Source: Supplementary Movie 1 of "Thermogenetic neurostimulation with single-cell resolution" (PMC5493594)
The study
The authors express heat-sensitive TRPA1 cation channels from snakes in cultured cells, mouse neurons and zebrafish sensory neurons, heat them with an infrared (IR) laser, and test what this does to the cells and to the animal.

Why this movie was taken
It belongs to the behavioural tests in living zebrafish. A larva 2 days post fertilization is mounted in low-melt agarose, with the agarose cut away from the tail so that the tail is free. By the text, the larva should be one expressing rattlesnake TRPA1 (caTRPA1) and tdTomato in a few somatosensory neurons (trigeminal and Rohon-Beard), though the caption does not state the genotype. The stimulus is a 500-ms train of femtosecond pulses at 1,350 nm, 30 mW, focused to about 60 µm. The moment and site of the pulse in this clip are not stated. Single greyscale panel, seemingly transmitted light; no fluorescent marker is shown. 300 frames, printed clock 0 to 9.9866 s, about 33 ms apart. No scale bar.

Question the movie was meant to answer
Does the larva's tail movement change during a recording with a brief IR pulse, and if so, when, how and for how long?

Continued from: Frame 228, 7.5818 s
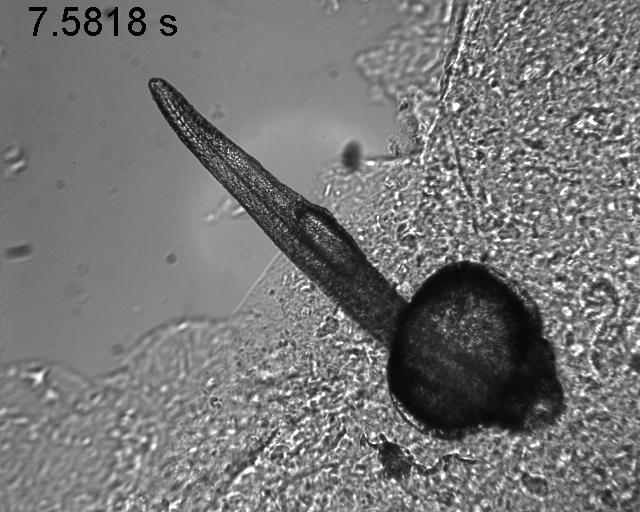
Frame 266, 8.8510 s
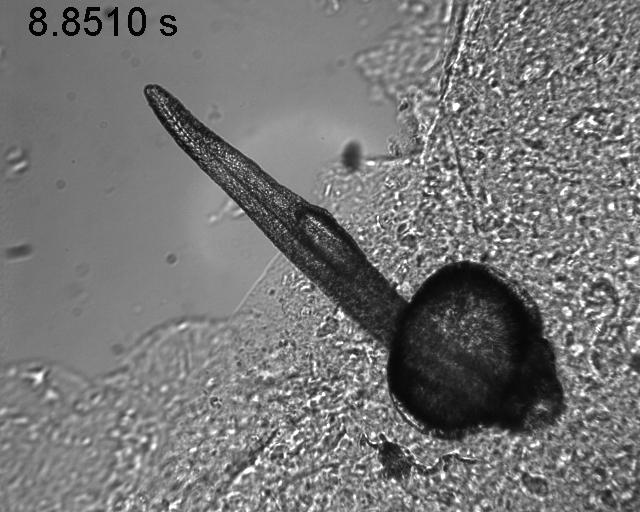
The larva's motor circuit stays quiet, with no second bend, beating or sudden twitch between any two successive frames, up to 3.5 s after the presumed pulse ended.

The tail creeps slightly further outward. The tip covers about 2 to 3% of the tail's length over 1.27 s in small steps that shrink by about 40%, while the trunk beside the yolk stays fixed. Slow viscoelastic give in the tissue or fading muscle tone could explain this; a swim command would be far faster. A steady passive drift is less likely, because before the pulse the tip crept at a similar, slowing pace in nearly the opposite direction. Both creeps look like the far tail settling after a previous posture.

A faint curve in the far tail persists. The evoked activity therefore probably ended without triggering further movement.

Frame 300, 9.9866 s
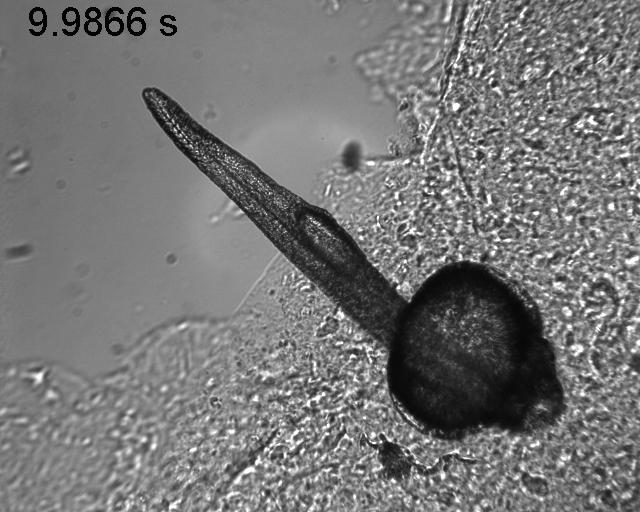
The larva's motor circuit stays at rest to the end of the recording, with no second bend, beating or twitch in any frame, up to about 4.6 s after the presumed pulse ended. The tail tip creeps outward by only about 1 to 1.5% of the tail's length, less than in the preceding interval, while the trunk beside the yolk stays fixed. The creep slows with a time constant of about 2 s, close to that of the oppositely directed creep before the pulse, so the same slow tissue or muscle-tone recovery could underlie both.

Over the whole clip, five quiet seconds are followed by one deep bend to one side, starting late in the presumed heating, peaking about 0.2 to 0.3 s after it and unwinding over roughly 2 s, without visible alternation. Heating probably triggered a brief spinal motor command that did not become sustained swimming. In other work at 1.5 days, most single Rohon-Beard activations gave a fast turn with one or two alternating flips, but a minority gave a slow flexion without flips (PMC4904276); this response resembles the minority type. One response without an unheated or non-expressing control cannot show that caTRPA1 neurons, rather than native heat sensing or direct warming, started it.

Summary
A zebrafish larva's skin-sensing neurons excite spinal interneurons, which drive motor neurons and axial muscle; here only the tail reports this circuit. For about 5 s the tail stayed nearly straight, apart from a slowing creep of about 3% of its length, with no twitch between any two frames. A bright patch, probably light from the IR pulse, appeared at the trunk base at 4.910 s and was gone by 5.344 s. The tail stepped to one side at 5.277 s, hinging behind the yolk. The bend then spread tailward, probably as motor neurons recruited more posterior muscle segments, forming a deep coil by 5.54 s that held until about 5.61 s and probably tilted out of the focal plane. Anterior trunk opened first, then the posterior tail, in a slowing return lasting roughly 2 s. No opposite stroke appeared, and the tail only crept on to 9.987 s, still slightly displaced toward the bend. If caTRPA1 was present, heating probably opened it and depolarized Rohon-Beard neurons, but neither channel opening nor firing was visible.

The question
Yes, tail movement changes: one large, one-sided bend starts clearly at 5.277 s (a trace is detectable at 5.244 s), 0.33–0.40 s after the patch appears and before it disappears. The bend takes about 0.27 s to develop, holds for under 0.1 s, and mostly unwinds by 7.4 s, without swimming. The frames at 5.277, 5.444, 5.812 and 9.987 s show onset, deepening, return and rest. The movie answers when, how and for how long clearly. The link to the pulse is only partly answered, because its timing is inferred from the patch, which lasts 0.40–0.47 s. One trial without an unheated or non-expressing control cannot attribute the response to caTRPA1.

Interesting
The tail bends away from the trunk edge where the patch is brightest (5.277 s). This cannot yet be read as a crossed reflex: that edge lies opposite the probable yolk extension, so it is probably dorsal rather than left or right. Laterality would be informative, because in other work activating one Rohon-Beard neuron turned larvae mostly toward the stimulated side, and activating several turned them away (PMC4904276). Heating one or several identified neurons on each side of upright larvae would test it.

The bend both forms and releases from front to back, yet never alternates. The trunk turns at roughly 0.2–0.3 degrees per millisecond, close to the slow, flip-less flexion seen in a minority of single Rohon-Beard activations (about 0.34) and far below the usual fast turn (about 1.7; PMC4904276). Confidence is moderate, since age, mounting and projection differ; drag and elasticity also shape it. Motor-nerve recordings in paralysed larvae, at several pulse lengths, would show whether alternating drive is absent.

Recovery is slow, and the tip ends roughly a tenth of the tail's length from its pre-bend position. The tail also crept before the pulse, in nearly the opposite direction and with a similar time constant of about 2 s, while floating particles drifted steadily another way. Tissue viscoelasticity or fading muscle tone would explain both better than drift. Muscle recordings, and passive bending of anaesthetized larvae, could separate these.

